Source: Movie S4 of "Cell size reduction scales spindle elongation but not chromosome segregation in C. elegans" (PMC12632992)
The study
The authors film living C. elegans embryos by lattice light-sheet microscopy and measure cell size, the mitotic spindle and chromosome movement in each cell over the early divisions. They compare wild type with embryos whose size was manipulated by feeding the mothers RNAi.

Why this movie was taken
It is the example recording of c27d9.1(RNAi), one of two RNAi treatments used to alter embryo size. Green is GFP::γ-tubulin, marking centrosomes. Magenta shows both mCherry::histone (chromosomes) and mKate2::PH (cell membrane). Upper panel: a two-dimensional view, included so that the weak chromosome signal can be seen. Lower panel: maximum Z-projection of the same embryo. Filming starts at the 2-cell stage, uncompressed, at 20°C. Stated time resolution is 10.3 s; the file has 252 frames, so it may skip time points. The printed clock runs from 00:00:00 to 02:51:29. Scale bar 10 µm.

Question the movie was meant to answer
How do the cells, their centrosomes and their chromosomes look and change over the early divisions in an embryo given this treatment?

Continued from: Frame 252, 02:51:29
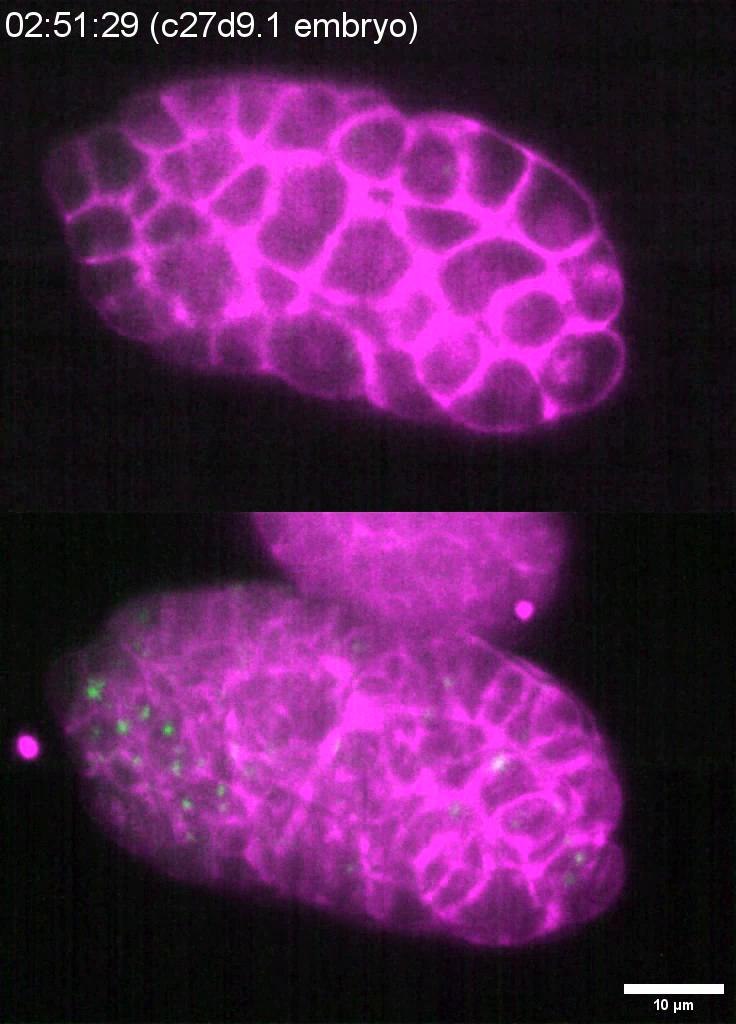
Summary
The embryo cuts a fixed volume into smaller cells while mitosis passes between lineages on separate clocks. In each staged division, centrosomes mature and flank the nucleus, chromosomes condense and align, spindle elongation separates the sisters, a furrow follows, and γ-tubulin disperses. AB's furrow crosses the viewed plane by 4:38 and P1's by 7:22. ABa and ABp follow at 18-23 min, EMS at 22-25, and P2 at 27-31, with P3 kept beside the gut precursor E. The next AB round enters anaphase near 37 min, followed by MS and E (46-52), C (51-57) and P3 (about 1:00-1:02). The gaps between AB rounds then lengthen from about 18 min to 21, 30, 33 and 36. Ea and Ep pause for about 44 min, sink inside by about 1:32 and probably divide there across the depth; a presumed gut cell divides again, visibly, at 2:18-2:23. P4's entry could not be followed. The embryo ends as many small cells, in which posterior cells enter mitosis while probable gut cells rest.

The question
The movie answers this partly. Cells shrink while division order and asymmetry follow the normal pattern (0:00, 25:14, 45:50, 1:31:50, 2:51:29). Spindles shrink with them: before anaphase, poles lie about 11 µm apart in P1, 9 in P2, 7 in E and C and 5 in P3, all in projection. Anaphase then spreads them to about 22, 14, 15, 14 and 13 µm (P1, 0:00-6:41; E, 45:50-50:38; P3, 58:11-1:02:18). Spindle size also follows embryo size across the study's example recordings: P1's poles go from about 11 to 22 µm in this roughly 58 µm embryo, 9 to 17 µm in the roughly 50 µm wild type, and 8 to 13 µm in the roughly 40 µm ani-2(RNAi) embryo. Chromosomes are clear in P1, P2, E, C and P3 but faint in AB, EMS and MS, and late pole pairing is ambiguous. One embryo per condition, measured in projection, cannot show what this RNAi changes beyond size.

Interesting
1. Spindle poles draw together before anaphase, from about 9 to 7 µm in E and C and 9 to 5 µm in P3. Inward forces may gain the advantage once the nuclear envelope breaks down. I am fairly confident, although tilt contributes. Three-dimensional pole tracking with an envelope marker, then partial dynein depletion, would test this.

2. Chromosomes separate mainly because the poles move apart: E's chromatin stays about 3.5 µm from each pole, and in P2 the gap widens from 4.5 to 7 µm. The widening might reflect cortical pulling on the centrosome or its outward expansion. I am confident of E, less so of P2's cause. Laser-cutting the midzone or depleting GPR-1/2 would separate pulling from pushing.

3. C and Cp furrow mainly from the free surface, and Cp's histone rounds before membrane crosses this plane. Contacts may restrain the inner cortex. I am moderately confident, from single planes. Imaging myosin in isolated and reattached cells would test it.

